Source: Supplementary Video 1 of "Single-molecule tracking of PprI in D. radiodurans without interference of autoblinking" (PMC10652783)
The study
The authors want to follow single molecules of the DNA repair factor PprI, tagged with the photoconvertible protein mMaple3, in live bacteria. Earlier work reported that some bacteria give fluorescent spots without any label ("autoblinking"), which could be confused with tagged molecules. They compare unlabelled and tagged strains in three imaging media: rich medium (TGY), phosphate buffer (PBS) and minimal medium (MM).

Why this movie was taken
It is the unlabelled wild-type strain, cultured and imaged in TGY. There is no fluorescent tag, so any signal is not from mMaple3. Single greyscale fluorescence channel, near-TIRF (HILO) illumination, cells on an agarose pad. Cells were pre-bleached with strong 561 nm light (23.0 mW), then filmed under low 561 nm excitation (2.7 mW) and low 405 nm activation (1.48-3.69 µW), as for tagged strains. One panel, 300 frames, 0.01746 s per frame, about 5.2 s in total. Scale bar 5 µm.

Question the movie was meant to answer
What fluorescence do unlabelled cells and their surroundings give in this medium, where, how bright and for how long?

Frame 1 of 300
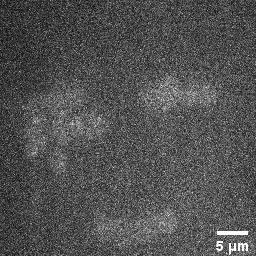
Three groups of unlabelled Deinococcus radiodurans are giving a weak, diffuse glow just above the background, with no convincing single-molecule spot yet. Each patch spans many micrometres. This bacterium is a coccus of roughly 2 µm that stays joined in pairs and tetrads after division, so each patch is probably several touching cells, although their walls and septa cannot be resolved in one frame.

In tagged strains, PprI would carry mMaple3. From other work, PprI is a protease that responds to DNA damage by cleaving the repressor DdrO, releasing DNA repair genes (PMC10904395). Here PprI is presumably present but invisible, so all light must come from the cells' own chemistry, the medium or the pad. In earlier work on this species, autoblinking came mostly from fluorophores of the growth medium, TGY above all, binding briefly to the plasma membrane, and carotenoid-deficient mutants blinked just as much (PMC6145920). The diffuse glow may have another source; flavins absorb mainly blue light, so they would be poorly excited at 561 nm.

The glow remains after the strong pre-bleach, so some emitters survived it, recovered, or were replaced from the medium. The slightly brighter grains inside the patches are hard to tell from photon noise. The next seconds will test whether compact emitters switch on, whether they sit on cells, and whether they last long enough to pass for tagged PprI.

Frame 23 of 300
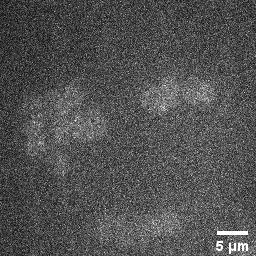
Unlabelled cells have now produced a compact emitter that comes and goes, so autoblinking occurs here without any mMaple3. On the lowest cell at the left group's outer-left corner, a point at the outer edge appears at frame 2, dims at frame 4, is strongest at frames 8-9 and 13, and is gone by frames 15-16. It therefore stayed active for about 0.23 s, flickering but in place. Inside the same group a second point peaks at frame 5. That place stays slightly brighter than its surroundings for the whole interval, as does another fixed point nearby, so these are probably dim, long-lived emitters rather than brief ones.

A steady position suggests a molecule bound to the envelope or to something large and slow, rather than one diffusing freely in cytoplasm. In earlier work such molecules were mostly TGY fluorophores held for a moment at the plasma membrane (PMC6145920). Arrival and release of one such molecule would look like this flicker, as would a dark state. In a tagged strain, such a spot could pass for immobile PprI.

The diffuse glow barely changes over 0.38 s, so its emitters are bleaching slowly or being replaced.

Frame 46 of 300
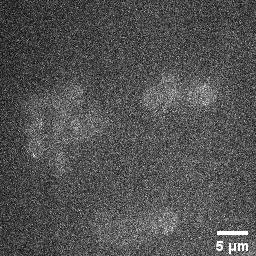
Autoblinking is not confined to the left group: an unlabelled cell in the right group now makes a compact spot of its own. Near the upper edge of the smaller patch it first rises around frame 25, is clear at frame 28, and flickers on through frames 31-34, 38 and 43-45, brightest at frame 40, before sinking into the glow at frame 46. The sightings stay within a few tenths of a micrometre for about 0.35 s. One held molecule flickering, or several binding in turn at one favoured place on the envelope, would both fit.

Tracking software could link such flashes into one immobile "PprI" track. The cell at the left group's lower-left corner is active again too: a new point on its inner face lights at frames 29-30 and 39-40, and a sharp point appears at frame 46 about half a micrometre from its earlier outer-edge source.

No convincing spot arises on the pad between cells, so emitters show up only when held by a bacterium. This does not exclude TGY as their origin, because a small molecule free in liquid would blur past within a frame. The diffuse glow persists at 0.8 s.

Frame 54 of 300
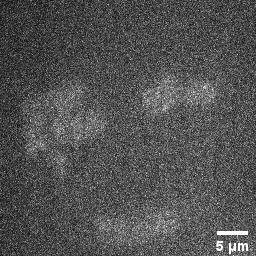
The unlabelled bacteria keep autoblinking, with one emitter going dark and another coming on within about 0.14 s. The point at the lower edge of the left group's lower-left cell is still present at frame 47 but gone by frames 48-49, so it stayed on for two frames. That makes it a real, very short emission.

In the right group, the smaller patch regains a faint compact spot near its upper edge. The spot holds its position from frame 50 to frame 54, at least 0.07 s. This region was active until frame 45, so it was dark for only about 0.08 s. The same bound emitter may be recovering, or a new molecule may have bound at the same favoured place; a neighbour switching on would look alike. Either way, repeated returns could be counted as several PprI molecules.

Its steadiness again argues against free cytoplasmic diffusion. The diffuse glow is unchanged, and no convincing spot appears on the pad.

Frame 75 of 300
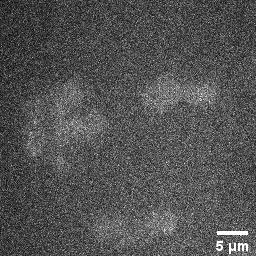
The same small region of an unlabelled cell in the right group keeps lighting up, so some feature of that place holds or attracts emitters. The spot near the upper edge of the smaller patch brightens at frame 57, weakens at frames 60-63, is clear at frames 64-65 and again at 68-69, and lingers weakly to frame 73. Counting its earlier flashes, this one place has been active on and off for about 0.8 s. Its appearances here coincide to within about 0.3 µm.

A permanently bleached molecule would not come back, but a fresh one could bind where it had been. In earlier work, autoblinking in this species behaved as repeated transient binding, unaffected by 405 nm light, and a few immobile hotspots lasted more than 1 s (PMC6145920). A single emitter with reversible dark states remains possible; this movie cannot tell them apart.

A tracker that allows gaps could join these flashes into one longer, immobile track, resembling PprI held on DNA or another large structure.

At frame 75 the site has dimmed and nothing shows an emitter moving from it. The diffuse glow holds at about 1.3 s, and the pad still gives no convincing spot.

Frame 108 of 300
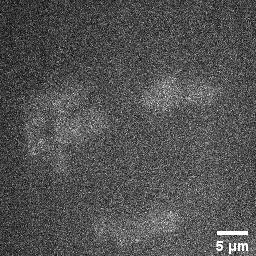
Flashes become sparser but do not stop: an unlabelled cell in the left group, just above the active lower-left cell, now switches on its own emitter. A compact point is strong at frame 90, still present at 91, and returns at frames 94 and 96, with weaker traces up to about frame 101. The sightings agree to within about 0.3 µm over roughly 0.2 s, so the source is held, as one flickering molecule or several binding in turn.

Meanwhile the site near the upper edge of the smaller right-hand patch does not convincingly return. Its emitter may have bleached, left the envelope or entered a dark state; these frames cannot tell which. Inside the left group, the two dim fixed points keep shining, so not every held emitter here is short-lived.

Autoblinking is therefore sporadic and shifts from cell to cell, while the steady glow probably comes from many emitters whose individual switching averages out. That glow still sets the background against which any tagged PprI would have to be detected.

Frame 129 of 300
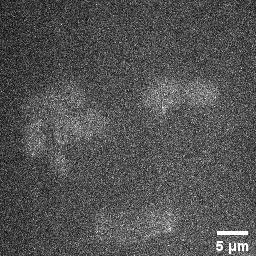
Emission shifts to the lower group, where the unlabelled cell at its right end brightens at two points on its outline. One lies on the lower margin and one on the upper, roughly 2.4 µm apart. Each is weak in any single frame, as at frames 110, 112, 117, 121 and 129 for the lower one, but both stand clearly above their earlier level when frames 111-129 are averaged. They are dim emitters held for tenths of a second, a kind that single frames understate.

On the larger right-hand patch, a compact spot appears at the lower margin at frame 125. Nothing clear is there at frames 126-128, and only a weak grain about 0.6 µm away at frame 129, so it was very short. That margin has carried a faint fixed brightness since the start, so a held source there may simply have flared.

These rim positions fit something at or near the envelope, as earlier work found for autoblinking molecules (PMC6145920), but the projected edge of a coccus cannot prove a surface location. The diffuse glow continues at about 2.2 s, and the pad still gives no convincing spot.

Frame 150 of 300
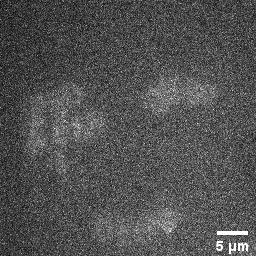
The unlabelled cell at the right end of the lower group remains the most active source. The held point on its lower margin flares at frame 144 and is weaker at frames 134, 147 and 148, and its average over frames 131-150 is the highest so far. The point on the same cell's upper margin fades over the same time. A dim emitter that stays held for tenths of a second and flares now and then would explain the lower one; several molecules binding in turn at one site would look the same.

On the larger right-hand patch, the lower margin falls back to the faint, steady brightness it had before the flare at frame 125, so it is dimmer rather than dark.

Inside the left group, grains at frames 133, 139 and 150 barely exceed noise one by one. The one at frame 139 coincides with the dim fixed point seen since the start, which is still shining. The diffuse glow persists at 2.6 s, and the pad still gives no convincing spot.

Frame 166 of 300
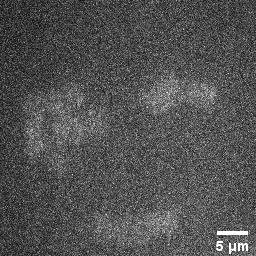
The unlabelled cell at the left group's lower-left corner bursts into activity at both ends. A sharp point at its outer edge is on at frames 153-155, weakens through 157-159, and flashes again at frames 164-165 within about 0.4 µm. Some 2.4 µm away, the face turned toward the rest of the group gives a compact spot at frames 161-165, brightest at 164 and nearly gone by 167, about 0.09 s. Both places flashed earlier in the movie, so this cell seems to have favoured sites for emitters, whether by repeated binding or by recovery from dark states.

A neighbouring cell toward the group's centre also blinks, at frames 154-155. Lasting two frames, it is a secure emission.

The blinks are brief, but they are not evenly shared: this one cell has given about two thirds of the strongest flashes so far. Its envelope may bind more emitters, or it may lie better placed in the thin illuminated layer. The lower group's right-end point dims after about frame 160 without vanishing. The diffuse glow is unchanged at 2.9 s.

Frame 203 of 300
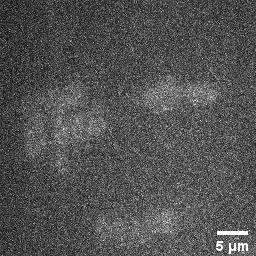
The unlabelled cells continue to autoblink sparsely, and the clearest event is on the lowest cell of the left group. Its upper part gives a compact spot at frames 196, 197 and 198, within about 0.2 µm, where nothing stood out at frame 191 and nothing clear remains by frame 203. The emitter was therefore held and on for about 0.05 s.

At the same time, some longer-lived light is lost. The dim fixed point inside the left group, visible since the first frames, weakens after about frame 160 and has nearly merged with the glow by the end of this interval, after roughly 3 s. The site on the cell that flashed at frames 90-96 has also fallen to the level of its surroundings. Bleaching, release from the envelope or a long dark state could each end such emission. The other fixed point in the group keeps shining.

At frame 203 a small grain near the larger right-hand patch lies about 1.2 µm from its active lower-margin site, so it is no evidence of recovery there. The diffuse glow persists at 3.5 s, so its sources are not rapidly exhausted.

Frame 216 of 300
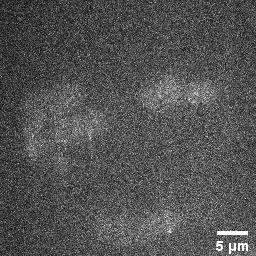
Unlabelled cells in all three groups are showing compact emission again within a short time. The clearest emitter lies at the outer edge of the left group's lower-left cell: it flashes at frame 210, then shines at frames 213, 214 and 215 and is gone by frame 216. Its last bright phase lasted about 0.05 s. The place matches, to within about 0.2 µm, the emitter that opened the movie at frames 2-14, so this is a favoured site rather than a new one. After more than 3 s, a fresh molecule binding there is at least as likely as the first one recovering.

In the smaller right-hand patch, a spot appears in the patch's interior at frame 214 and weakens over frames 215-216, compatible with one held emitter fading. It lies away from the earlier edge site, so it is another source. The lower group gains a point at the lower margin of its right end at frame 216, where a dim held source has already been flaring.

Near-simultaneous blinks in separate groups are probably chance among independent emitters. The diffuse glow persists at 3.8 s.

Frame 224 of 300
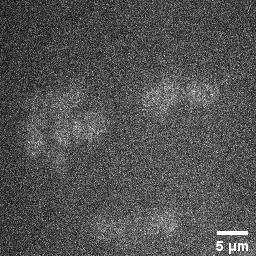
The unlabelled cell at the lower-left corner of the left group gives the brightest flash of the movie so far, at the outer edge where emitters lit up at frames 210-215. The site is unremarkable at frame 219, bright at frame 220 and reduced to weak grains at frame 221, so the bright phase lasted less than 0.04 s. It comes about 0.1 s after the last flash and some 0.3 µm away. A held emitter re-emerging from a dark state, a close neighbour, or another molecule binding briefly at the same favoured place could each do this.

The lower group's point at frame 216 is a real blink: it holds its place at frame 217 and is lost by frame 219. In the smaller right-hand patch the interior spot of frame 214 fades, but another lights at frame 218 about 0.6 µm away and leaves weak light there, so that cell's interior stays active.

Flashes this short would give only one- or two-frame localizations. A minimum track length would reject many of them, unless recurrences were joined across gaps. The diffuse glow is unchanged at 3.9 s, and the pad still gives no convincing spot.

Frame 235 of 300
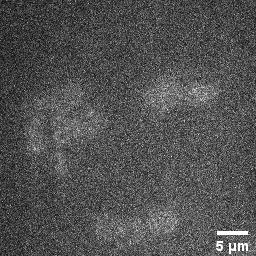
The unlabelled cells keep autoblinking weakly, and the lower-left cell of the left group again provides the best candidate. Light near its lower end recurs at frames 226-228, 230, 232 and 234-235, strongest at frame 230, so it is active for about 0.16 s. Over that time the sightings shift roughly half a micrometre inward from the outer edge. That could be slow movement along the envelope, several emitters flashing in turn, or localization error. From other work, about half of the autoblinking molecules in this species creep along the cell wall at about 0.065 µm²/s (PMC6145920). A tracker could take this for slow, confined PprI motion.

In the smaller right-hand patch, the interior site that lit at frame 218 is bright at frames 225-226 and 230 and again at 235. Averaged over this interval it is a compact, stationary spot, so it is a held source; the broader look at frame 235 probably adds a neighbour or noise.

The diffuse glow persists at 4.1 s, and no point on the pad recurs convincingly in single frames.

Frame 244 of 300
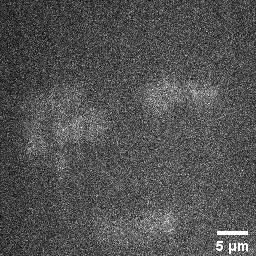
The held source inside the smaller right-hand patch goes on emitting from the unlabelled cell before it fades. It is brightest at frame 236, remains raised at 237-238, is indistinct at 239-241, and leaves weak grains at frames 243 and 244 within about 0.5 µm of the earlier place. Each sighting alone is close to noise, but the average over these frames keeps a compact spot at one location. One molecule held for some tenths of a second and flickering would fit, as would a succession of molecules binding at one site.

Inside the left group, a cell away from the outer edge gives a point at frames 240-241. Grains at frames 239 and 244 lie some distance off, with little distinct at frame 243, so a small cluster or noise is as likely as one held emitter. Such scattered localizations could mimic a slowly moving PprI molecule, although no continuous movement is visible.

The lower group's right end also looks brighter at frame 244, too weakly to count as a new flash. The diffuse glow persists at 4.2 s.

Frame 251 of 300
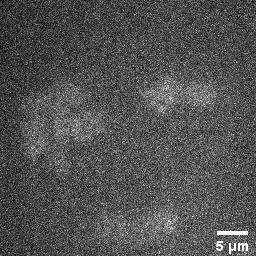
No unlabelled cell gives a strong flash in this short interval, but two are starting to brighten. At the lower margin of the larger right-hand patch, nothing stands out at frame 249, and a compact brightening begins only around frames 250-251, still close to noise. An emitter flared on this margin at frame 125, and a faint fixed brightness has been present there throughout, so the site was never fully dark. The rise may be a held emitter becoming brighter or a new molecule binding beside it.

On the lower-left cell of the left group, weak points at frames 245 and 247 lie about 1 µm inside its outer edge, too faint to count yet. The side of the larger patch facing the smaller one also turns grainy at frames 250 and 251, roughly 2 µm from the margin source, too far to be the same molecule.

The lower group's right-end cell keeps its dim, held point on the lower margin. Grains seen elsewhere on that cell at frame 251 lie more than 1 µm away and are not the same site. The left group's interior point does not return clearly. The diffuse glow persists at 4.4 s.

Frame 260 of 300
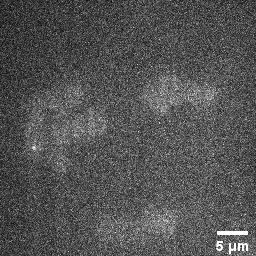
Two unlabelled cells now emit strongly at once. At the lower margin of the larger right-hand patch, the emitter rising at frame 251 stands out in every frame from 253 to 258 and has nearly sunk into the glow by frames 259-260. It was on for at least about 0.12 s. Its positions agree to roughly 0.2 µm, so it is held, probably in or on the envelope or another large structure. A flash spanning this many frames could pass a minimum track length and be read as immobile PprI.

The lower-left cell of the left group is brighter still. A spot flashes at frame 252, is faint at 253-255, then shines without a break from frame 256 to 260, dipping only at 259, with its end not yet seen. Its sightings agree to within about 0.3 µm. It lies about 1 µm inside the outer-edge site that flashed at frames 213-220, so it is another source on the same cell. One flickering emitter would fit, as would a second molecule binding just after the first left.

The diffuse glow persists at 4.5 s.

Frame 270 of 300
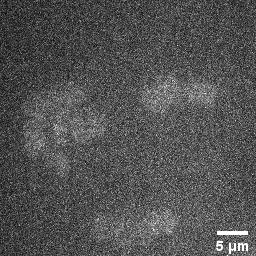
The unlabelled cells return to mostly weak, grainy emission as the strong emitter in the lower-left cell of the left group shuts off. Its sharp point is still at full strength at frame 261, reduced to a weaker brightening at frame 262 and indistinct at frame 263, so its unbroken bright phase, which began at frame 256, lasted about 0.1 s. A softer brightening at frame 265 lies in almost the same place, then breaks into grains. This fits one held emitter flickering weakly, a second molecule binding there, or a small cluster, in a cell that has already flashed repeatedly.

At the lower margin of the larger right-hand patch, a faint brightening remains at frames 261-262 and again at 266, close to the faint level this site has had all along. The emitter that shone there at frames 253-258 may be flickering rather than bleached, though this barely exceeds noise.

At frame 270 the lower group shows a small point at its left end, where no blink had been counted; it is a single sighting. The diffuse glow persists at 4.7 s, and no flash stands out on the pad.

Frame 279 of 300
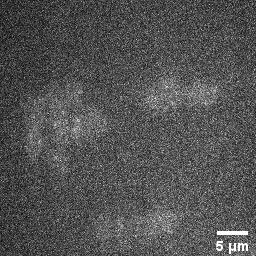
Two unlabelled cells of the left group switch on compact emitters in quick succession. The first, on the cell just above the lower-left one, is on at frames 274, 275 and 276, about 0.05 s, and lies roughly 0.5-0.7 µm from the place that flashed at frames 90-96. It could be a different molecule held by the same stretch of envelope.

The second is in the group's interior, away from its outer edge. Its surroundings are even at frames 270-271, a clear spot stands out at frames 276, 277 and 278 in almost the same place, and some brightness remains at frame 279. The emission therefore lasted at least 0.07 s, and its end is not yet seen. This agreement between frames is better evidence for blinking in the group's interior than the scattered grains around frame 241.

At frame 279 a second patch about 1.5 µm away is also bright. Because both places are bright at once, a second weak emitter or noise is more likely than one moving molecule. In a tagged strain, linking them could create a false jump by PprI.

The point at the lower group's left end is gone by frame 271, so it stays uncounted. The diffuse glow persists at 4.9 s.

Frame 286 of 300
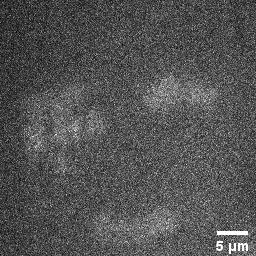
The unlabelled cell inside the left group goes on emitting, which makes this one of the more sustained sources in the movie. Of the two places bright at frame 279, the lower one stays active: it is weak at frames 280-282, sharpest at 283, weaker and more spread at 284, then compact again at 285 and still raised at 286. The compact sightings agree to within about 0.5 µm. One held emitter flickering on this timescale, molecules binding in turn, or a few weak ones clustered there would all fit. The upper place loses its distinct brightness, which supports the earlier view that two sources overlapped rather than one molecule moving.

In a tagged strain, the scatter between frames could be read as slow, confined PprI motion.

At frame 286 the lower-left cell, a recurrent source, turns grainy again, but this is a single sighting. The diffuse glow persists at 5.0 s, and no flash stands out on the pad.

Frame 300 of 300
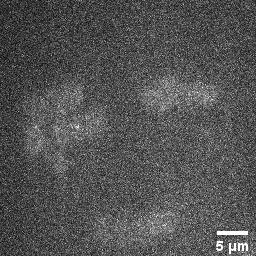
The unlabelled cell inside the left group keeps emitting until the recording ends. Its spot is strongest at frame 287, then recurs at frames 288, 291, 294, 298 and 300. From its first flash at frame 276 the activity spans about 0.4 s, and the sightings shift by roughly 0.6 µm. Slow creep of one molecule along the envelope, or neighbours lighting in turn, would both fit. In a tagged strain this could become a long, apparently confined PprI track.

It is not the longest-lasting source. The smaller right-hand patch flickered at one place for about 0.8 s, and one dim fixed point inside the left group has shone throughout. At frame 300 a cell in the left column also gives a point, a single sighting.

Over 5.2 s, the cells supply a persistent glow, dim held points lasting seconds, and sparse flashes mostly of one to three frames. The pad gave no convincing flash; only averaging reveals one faint fixed point about 2 µm from the larger right-hand patch. Transient binding of TGY fluorophores to the membrane, shown in earlier work (PMC6145920), would explain the flashes, though their chemistry remains unknown.

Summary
Unlabelled *Deinococcus radiodurans* gives three kinds of light without mMaple3. Three cell groups keep a diffuse glow for 5.2 s with no fading. A few dim points on the cells stay lit for seconds: one inside the left group throughout, another there for about 3 s, and faint ones on the lower margins of the larger right-hand patch and of the lower group's right-end cell. Over these, brighter emitters flash: about half in a single frame, most others for two or three, and a few for 0.1-0.2 s. The left group's lower-left cell is the main source, giving 21 of the 32 strongest sightings, at its outer edge (frames 2-14, 153-165, 210-220), inner face (29-40, 161-165) and nearby (252-261). The smaller right-hand patch flickered at one place at 0.4-1.3 s; the larger one flashed at 4.4-4.5 s; the left group's interior emitted from 4.8 s to the end. Flashes became sparser between 1.3 and 2.4 s but did not stop. Most stay in place, which fits emitters held on the envelope. No cell growth or division was seen.

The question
The movie answers this largely. In TGY, unlabelled cells glow continuously and autoblink; frames 2-14, 28-45, 161-165 and 253-261 show the clearest flashes. The brightest flash rises several times above the cell's own glow, but many barely exceed noise, and there is no photon calibration. The surroundings give no convincing flash; averaging shows one faint fixed point on the pad about 2 µm from the cells. In tagged cells, one- and two-frame flashes would mostly fail a minimum track length, whereas those of 0.1-0.2 s could pass as immobile PprI. In the companion movies, one field each, strong flashes were not rarer in PBS or minimal medium (about 32 and 18 per 100 µm² of cell, against 8 here). The stronger glow in TGY may hide weak ones, and single fields cannot settle the effect of medium. The tagged strain in TGY gave about 79.

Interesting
First, flashes return to the same places, above all on one cell. This could be one held emitter leaving a dark state, or fresh molecules binding at a favoured site. Earlier work supports the second: in this species autoblinking came from medium fluorophores binding briefly to the plasma membrane, released at about 18 per second, unaffected by 405 nm light, with some hotspots beyond 1 s; carotenoid mutants blinked normally (PMC6145920). The short flashes here agree. I am sure of the recurrence and moderately sure of the cause; varying 405 nm power and washing out TGY would test it.

Second, dim points last for seconds while flashes last hundredths. They may be tightly held molecules of the same kind, or a different emitter. I am sure of their persistence only; longer recordings and emission spectra could separate them.

Third, the glow differs from cell to cell: within the lower group, the right-end cell is more than twice as bright above background as the left-end cell and matches the right group. Cells may differ in adsorbed medium or metabolic state, but focus and uneven thin-layer illumination could explain it. My confidence is low; flat-field correction and focal stacks would test it.

